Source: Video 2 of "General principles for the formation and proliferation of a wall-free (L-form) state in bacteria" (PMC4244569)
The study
The authors block synthesis of the precursor of the peptidoglycan cell wall in several bacterial species, under osmotically protective conditions, and examine the resulting wall-deficient cells, called L-forms.

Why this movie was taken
It is one of two basic time-lapse examples of L-forms of the Gram-positive bacterium Corynebacterium glutamicum ATCC13032. The cells are in liquid nutrient broth with osmoprotective, sucrose-containing medium (NB/MSM) plus D-cycloserine, which inhibits the enzymes that make D-Ala-D-Ala for the wall precursor. According to the methods, an exponential-phase L-form culture was placed in an adherent glass-bottom dish, washed and given fresh medium with the drug. Single panel, phase contrast, 100x oil objective; there is no fluorescent marker, and cells in focus appear dark on a grey background. One image every 5 min for about 3 hr 30 min; the printed clock runs from 0 to 210 min. Scale bar 3 µm.

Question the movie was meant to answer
What happens over time to the size, shape and number of individual C. glutamicum cells kept without a wall?

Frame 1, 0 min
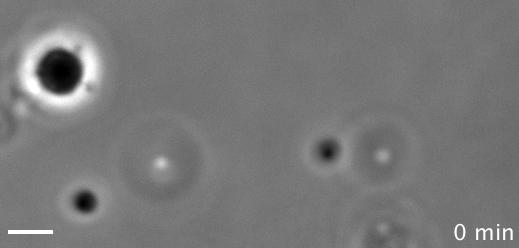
Walled *Corynebacterium glutamicum* is a rod. It builds new peptidoglycan at its poles, where the scaffold DivIVA (Wag31) recruits the synthesis machinery, and it divides by an FtsZ-guided septum. Its peptidoglycan also anchors arabinogalactan and, through it, the mycolic-acid outer layer. D-cycloserine blocks alanine racemase and D-Ala-D-Ala ligase, starving the wall of precursor, while sucrose balances the turgor that would otherwise burst the naked cell. The experiment asks whether a cell bounded mainly by membrane can still grow, and whether it can multiply without a wall to build a septum from.

At the start, the cells have already lost their rod form, as expected from an established L-form culture. Membrane tension now sets their shape, rounding them into spheres. One large cell is about 3 µm across and two smaller ones about 1.5 µm, so size is no longer tightly held, although some may lie slightly out of the focal plane. All three are strongly phase-dark, which indicates dense, retained cytoplasm and an intact membrane. The faint ringed bodies with bright centres are probably cells lying well out of focus, though lysed ghosts cannot be excluded. No focused cell shows a clear constriction or protrusion; tiny specks beside the large cell could be small vesicles or debris.

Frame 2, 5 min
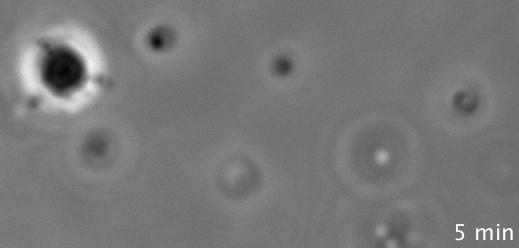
The large L-form holds its volume over these five minutes, still about 3 µm across and strongly phase-dark, so its membrane remains intact and it has neither lysed nor measurably grown. Its surface is less smooth: the outline is slightly angular with a shallow bulge on the lower side, and short, faint beaded strands lie at its upper left and right. Without a rigid wall, excess membrane could be drawn out into such protrusions or small vesicles, but the cell may simply have rolled, bringing existing bumps or stuck debris into profile. No neck or separating daughter is visible.

The smaller bodies have changed places, and several new ones are in view. They are most likely unattached cells drifting or settling through the liquid, so the higher count is not evidence of division. Some contain uneven density, perhaps internal vesicles or partly condensed cytoplasm, though defocus could produce the same look.

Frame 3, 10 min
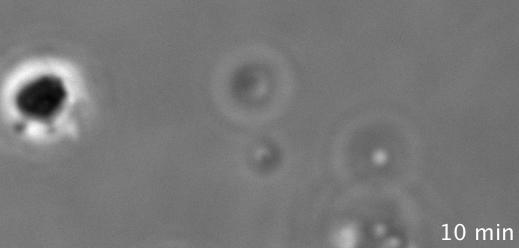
The large L-form has left its near-spherical shape and become a slightly elongated, blunt-cornered body, while its projected area stays roughly the same and its cytoplasm stays strongly phase-dark. A sphere encloses its volume with the least surface, so a real departure from it means the cell has more envelope than it needs. In *Bacillus subtilis* L-forms, excess membrane synthesis drives such deformations and can lead to scission; the same may be starting here. The flattened sides and corners could also come from stiff residual envelope, or from an irregular cell that has rolled and come into sharper focus.

The beaded strands seen at 5 min are no longer recognisable. One small dark body, about 0.5 µm, still lies beside the cell, with a fainter one near its lower edge; they could be vesicles or adhering debris, and neither was seen to bud off. The cell has no dividing neck. Most of the smaller bodies have drifted out of view or focus, so the lower count does not show cell death.

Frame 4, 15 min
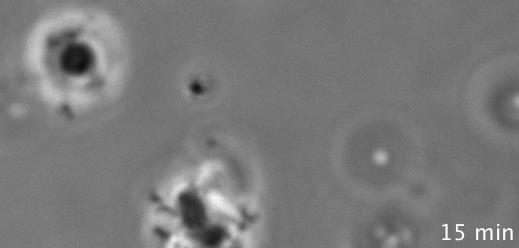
The large L-form again shows a smooth, round outline, now about 2 µm across, with roughly 40% less projected area than at 10 min. The best reading is that an elongated cell has turned end-on while shifting out of the focal plane, because its bright rim has spread into a wide grey ring. Loss of cytoplasm would be another explanation, but no dense daughter lies beside it and its body stays strongly phase-dark. It lies about 3.5 µm from its place at 10 min; it had moved about 2 µm in the preceding five minutes, so it is probably the same, loosely held cell, tumbling as it shifts. Short beaded appendages lie around it on several sides, so these strands seem to stay with the cell.

A larger irregular group has also come into view, with at least two dense bodies touching and short beaded strands radiating around them. This strengthens the view that the strands are real cell-associated structures, probably thin membrane protrusions or vesicle chains, though mycolate-rich envelope remnants are possible. The group already had this form when it appeared, so the frames do not show whether the bodies arose by splitting or by clumping.

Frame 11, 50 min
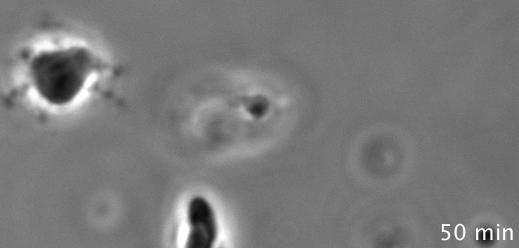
The large L-form tumbles between round and elongated outlines, which shows that it is an irregular body rather than a relaxed sphere. It looked nearly round at 20 min and only slightly elongated at 25, then spindle-shaped at 30, bean-shaped at 35, and wedge-like and tapered at 40–45 min; it is now a rounded triangle, a little over 3 µm across. A bare membrane bag at minimal surface would look round from every side, so this strengthens the case for excess envelope, as would follow if lipid synthesis outpaces volume, though stiff mycolate-rich remnants could also hold corners. Some of the changes must be new views of one body. Its cytoplasm remains dark, which argues against lysis. The projected area was already back above 5 µm² at 20–25 min, so the apparent loss at 15 min was probably orientation and focus.

Beaded strands now radiate from several sides, compatible with membrane tubes pearling into vesicles. The small spheres nearby come and go without a visible neck, so drift explains them better than budding. A newly seen elongated cell has a slight waist, but its lower part is cut off and no scission is seen.

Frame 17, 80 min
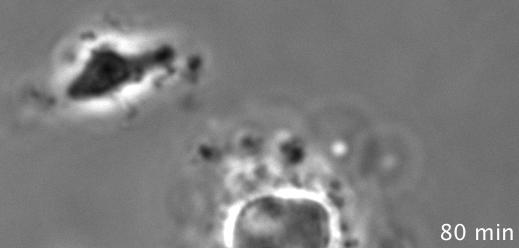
The large L-form is now deforming outright, drawing part of its body into an arm. It still looked compact and nearly round at 55 min, but at 60 min it was a bent body about 5 µm long with a broad, phase-dark lobe. It then showed a thin stalk ending in branched strands at 65 min, a tapering arm at 70 and a broad lobe again at 75. This order is not steady thickening: the cell is probably turning, and the arm may also be changing calibre. By 80 min the arm is about 3 µm long with a swollen tip, and the whole cell spans about 7.5 µm, more than twice its starting width, so rolling alone no longer explains its shape. The arm is phase-dark and continuous with the body, so cytoplasm probably fills it. Excess membrane would permit this extrusion, as in *B. subtilis* L-forms, and the swollen tip is compatible with early pearling. A small dark body lies just beyond the tip; it may have pinched off, but scission was not seen.

A chain of dark, rounded bodies drifted past at 65 min, compatible with incomplete separation or clumping. A much larger, paler cell has now drifted in, surrounded by small bodies; its uneven interior suggests internal vesicles or diluted cytoplasm, and it shows how loosely size is controlled.

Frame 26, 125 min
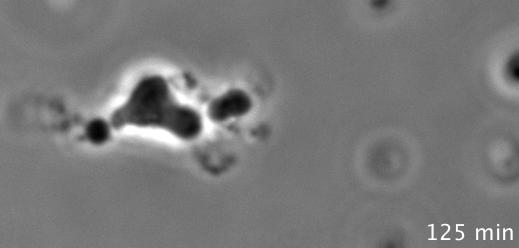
The large L-form buds at both ends between 80 and 125 min, without a wall to build a septum from. The drawn-out arm of 80 min is replaced at 85–90 min by a round, dense body about 1.5 µm across, joined to the parent by a short grey neck; cytoplasm has probably collected in the tip while the arm behind it thinned. This is the clearest bud so far. A body is blurred among fine granules there at 95–100 min, and by 105 min a dense one about 2 µm long lies beside the same end, across a clear gap. It is probably the same bud, separated or nearly so, but a fine tether could be lost in the bright rim. It is not clearly in focus at 115–120 min, and the two-lobed body beyond that end at 125 min is probably its return, though a drifting cell is possible.

The opposite end repeats the process. A tapered, phase-dark lobe at 110 min is a knob on a faint bridge at 115 min, and by 125 min a round body about 1.5 µm across sits just off the parent's pointed tip. Excess membrane would favour such budding, and in *B. subtilis* L-forms it needs no FtsZ (PMC5390494); whether that holds here is untested. The parent stays dark and now has three corners, its right lobe thickening after 120 min. Pale spheres with compact dark contents also passed by, perhaps cells with condensed or leaking cytoplasm.

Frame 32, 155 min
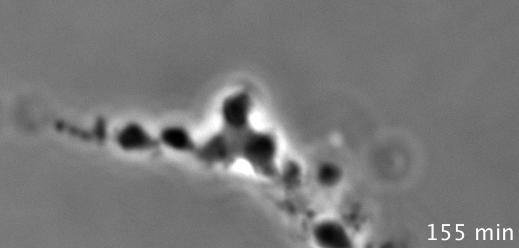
The large L-form is now a branched parent with a chain of smaller bodies at one end, in a pattern that resembles membrane pearling rather than septal division. The single round body at its left tip has become two: at 145 min a second dark body appears in the row, and by 150 min the inner one is drawn out from the parent on a tapering neck. Either the parent's tip has budded again or the first body has divided. At 155 min both are dense, about 1.5–2 µm long, with pointed ends and thin grey links, suggesting membrane tethers under tension.

The parent's right arm looked thin at 140 min, and by 145–150 min the whole parent was branched and phase-dark. Five minutes later it shows three dense lobes, roughly 1.5–2 µm across, around a paler centre. That centre is still darker than the medium, so the lobes remain joined; cytoplasm may be draining into them as the junction thins, but a junction lying out of focus would look the same. The lobes stay dark, which argues against lysis. Multiplication is therefore unequal and occurs at the arm tips, and final scission remains unseen. The dark body at lower right has stayed near the right arm since 130 min and probably descends from the earlier bud at that end.

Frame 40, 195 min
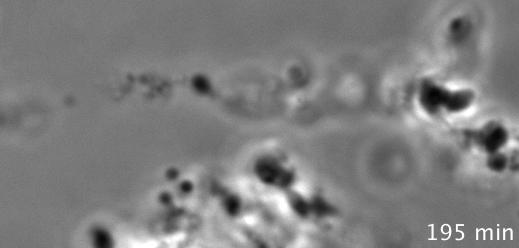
The large L-form's derivatives are still multiplying, and the bodies it formed seem to repeat the process. The two left-hand bodies of 155 min had stretched by 180 min, one into a long bent body and one into a thick head with a narrow tail, and their combined projected area had risen by about a third. A third, head-and-tail body beside them is an extension of the parent's own left arm, which tapered toward the row from 170 min, so the parent keeps adding to the chain. By 190 min the long body has become two, the middle one is a dumbbell, and the new one is two, giving a row of about five. They probably grow, make excess membrane, elongate and pinch again, producing unequal offspring. Several gaps look clear, but thin tethers could be unresolved. The right arm also formed a round body on a thin bridge at 160 min.

The parent was still a joined, branched body at 170 min, with three dense lobes around a paler centre at 185 and a forked arm at 190. Its compact look at 195 min is partly defocus, since one arm lies as a blurred ring above it. Most of the row also looks pale at 195 min, but it faded at 185 min and came back dense at 190, so defocus explains this better than lysis. The lower cluster appeared blurred at 185 min, so it cannot be counted as new progeny. Fine granules at the chain ends are probably small vesicles; whether they carry DNA is unknown.

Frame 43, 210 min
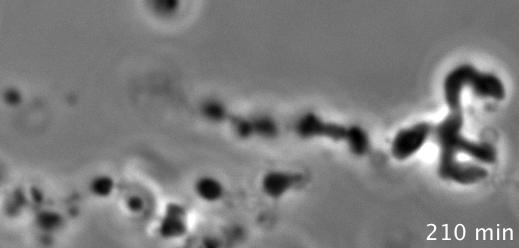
The large L-form ends the movie as a branched tubular body beside a row of smaller ones, so this wall-deficient lineage is probably still multiplying by tubulation and pearling. The parent seemed a compact two-lobed body at 195 min, but several arms are back in view by 200 min, and since it already had a forked arm at 190 this is mostly refocusing and turning. It was partly out of view at 205 min. By 210 min it has a long hooked arm and two shorter ones, about 0.6–1.4 µm wide and phase-dark, so filled with cytoplasm. Excess membrane probably drives the tubes, although residual envelope could help hold them.

The row is dense again by 200 min, confirming that its fading was defocus, not lysis. Within it, one tailed body becomes two-lobed by 205 min, as pearling predicts. The body next to the parent becomes a teardrop on a thin neck, probably nearing scission. A dumbbell and its neighbour, apparently separate at 200 min, share a bridge at 210, so gaps do not prove separation. In *Listeria* L-forms, pearled bodies likewise stay linked for a time by thin membrane tubes (PMC5123018). The lower cells keep drifting and cannot be counted as offspring.

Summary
With D-cycloserine starving the wall of D-Ala-D-Ala and sucrose balancing turgor, the *C. glutamicum* cell's shape depends mainly on its membrane and any residual envelope. The main L-form begins as a dense sphere a little under 3 µm across. From 10 to 55 min it tumbles between round and angular, spindle, bean or triangular outlines, showing that it has left the sphere. It extends a cytoplasm-filled arm from 60 min and spans about 7.5 µm by 80 min. At 85–90 min that end carries a round bud on a neck, which looks separate by 105 min. The opposite end forms a second bud at 115–125 min. A pair of bodies lies there by 150 min, and a row of about five by 190 min, partly from bodies that stretch and pinch again and partly from the parent's own arm. At 210 min the parent is a branched tube beside a teardrop, a dumbbell and smaller bodies. The lineage probably makes surface faster than volume, so its envelope deforms, tubulates and pearls, as in *B. subtilis* L-forms (PMC5390494). In a companion movie with cerulenin, which blocks fatty-acid synthesis, *C. glutamicum* L-forms mostly become large smooth spheres over about 16 h, which fits. The main lineage shows no clear lysis.

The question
Shape is answered clearly: a sphere (0 min) becomes armed (80 min), budded (85–125 min), beaded (150–190 min) and branched (210 min). Number is answered less firmly. One cell gives rise to a chain, which supports irregular, unequal multiplication from both ends, but no final scission is resolved, a bridge appears at 210 min where a gap seemed clear at 200, and drifting cells prevent a reliable count. On size, projected area rises from about 6 µm² to over 20 µm² for the parent plus its row. If all bodies have round cross-sections, surface roughly triples while volume rises much less, perhaps by a third; defocus, thickness and bodies beyond the field make these rough values. Individual buds are mostly about 1–2 µm, far smaller than the branched parent.

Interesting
1. Arms and buds stay narrow, about 0.6–1.6 µm, although the starting sphere was nearly 3 µm wide. Membrane mechanics, residual wall or DivIVA-guided tip growth could set this calibre. I am fairly sure of the range but unsure of the cause. Fluorescent DivIVA, wall labelling with muropeptide analysis, and graded lipid-synthesis inhibition could separate these.

2. Fine beaded strands recur around cells (5, 15, 50, 80 and 155 min). They could be membrane tubes, vesicle chains or shed mycolate-rich envelope. Their presence is clear; their composition is unknown. Membrane dye, a trehalose-based mycomembrane probe, a DNA stain and cryo-electron tomography would identify them and show which pieces could be viable.

3. Bodies stay aligned and apparently tethered after pinching (155–210 min), so cytoplasm may remain shared, as shown by photobleaching in *Listeria* L-forms (PMC5123018). Bridges are visible here, but continuity is a guess. Photobleaching cytoplasmic GFP in one body would test exchange; labelled chromosomes would show which bodies inherit DNA, and FtsZ depletion whether separation needs the normal division machinery.

